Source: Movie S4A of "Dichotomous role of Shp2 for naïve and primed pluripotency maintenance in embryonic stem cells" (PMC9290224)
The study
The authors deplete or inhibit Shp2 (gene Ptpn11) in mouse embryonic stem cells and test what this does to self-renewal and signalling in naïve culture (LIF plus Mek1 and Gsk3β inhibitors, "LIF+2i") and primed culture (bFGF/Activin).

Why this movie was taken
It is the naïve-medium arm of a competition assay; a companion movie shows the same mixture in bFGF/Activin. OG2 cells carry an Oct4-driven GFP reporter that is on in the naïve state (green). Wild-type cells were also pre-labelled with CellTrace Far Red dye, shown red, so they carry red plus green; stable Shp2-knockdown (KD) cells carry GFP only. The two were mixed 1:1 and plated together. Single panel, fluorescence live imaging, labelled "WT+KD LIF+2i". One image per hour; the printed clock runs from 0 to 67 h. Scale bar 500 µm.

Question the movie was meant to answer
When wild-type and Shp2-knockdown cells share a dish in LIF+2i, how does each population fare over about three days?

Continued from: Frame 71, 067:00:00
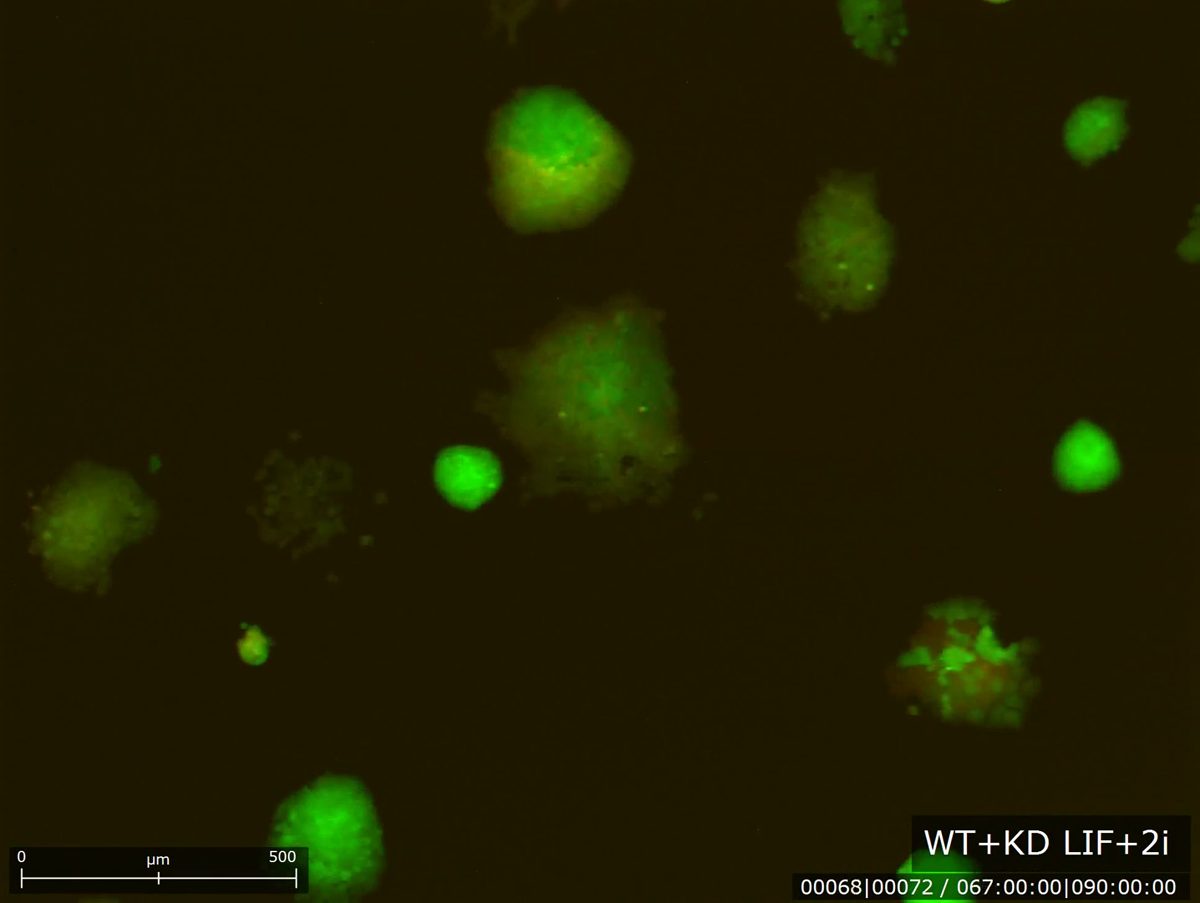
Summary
Mouse embryonic stem cells self-renew here in medium where LIF supports STAT3 while Mek1 and Gsk3β inhibition block ERK priming and stabilise β-catenin. Shp2 normally feeds Ras-ERK upstream of Mek1, so its loss should matter less. At 0 h, sparse single cells and small groups of both presumed genotypes lay apart, about eight of each. By 17–23 h most had enlarged in place into small colonies. Contacts repeatedly loosened into rounded bodies and re-formed within hours, probably often mitotic rounding, though some death is likely. By 43 h, most GFP-only, presumed knockdown colonies were compact domes, whereas many double-labelled wild-type colonies were broader, dimmer and ragged. At 48 h a wild-type lobe bridged the gap to a knockdown colony, which was drawn in and partly wrapped while keeping a distinct border to 67 h; two knockdown colonies touched at 58–59 h and had merged by 66 h. Most colonies grew; a small double-labelled cluster and a tiny GFP-positive body at the left barely did.

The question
Both populations survive and expand at similar rates in LIF+2i, with no visible elimination of either. From 0 to 47 h, before the mixed contact, total Oct4-GFP rose about 17-fold in GFP-only colonies and 14-fold in double-labelled ones, leaving the GFP-only share near one third (34%, then 38%). From 52 to 66 h, isolated knockdown and larger wild-type colonies both gained about 2–2.4-fold, a doubling time near 11–14 h. Wild-type colonies cover more area (13-fold gain by 47 h, against 8-fold), so footprint alone would wrongly suggest an advantage. The medium matters: in the companion bFGF/Activin movie, GFP-only signal stays flat to 47 h and falls to less than half its start by 67 h, while labelled cells spread and scatter. GFP there also follows Oct4 activity, so that fall need not all be cell loss. Few colonies, no cell counts, GFP as a proxy and possibly incomplete starting label leave small fitness differences unresolved.

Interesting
Several isolated knockdown colonies become rounder and brighter per area for Oct4-GFP than most wild-type colonies by 43–67 h, yet total GFP grows equally, so piling into thicker domes may explain much of it. Shp2 loss might raise cohesion or STAT3 activity; Shp2-null embryonic stem cells do show more STAT3 phosphorylation after LIF (PMC3924847). Not all fit: the bottom-edge GFP-only colony was flat and dim before merging. Moderately sure of the pattern, unsure of the cause. Test with confocal volumes, phospho-STAT3 and E-cadherin staining, and Shp2 rescue.

The wild-type–knockdown border stays distinct for about 18 h, whereas two knockdown colonies lose their sharp border within about 8 h. Different adhesion or tension might limit mixing, but the same label hides mixing in the second pair, so this is a weak inference. Test with differently coloured same-genotype and mixed-genotype pairs.

The right-hand wild-type patch separates into GFP-rich bands and GFP-poor areas whose CellTrace is similar at 58 h and at most about twofold higher by 67 h. The GFP-poor area is visible from about 37 h and still present at 67 h, so wholesale death is unlikely; these may be cells losing Oct4-driven GFP. CellTrace per area, as displayed, holds or rises in most wild-type colonies despite 20–60-fold larger footprints, so it cannot count divisions here. Test with EdU, a death dye, and Nanog and lineage-marker staining.

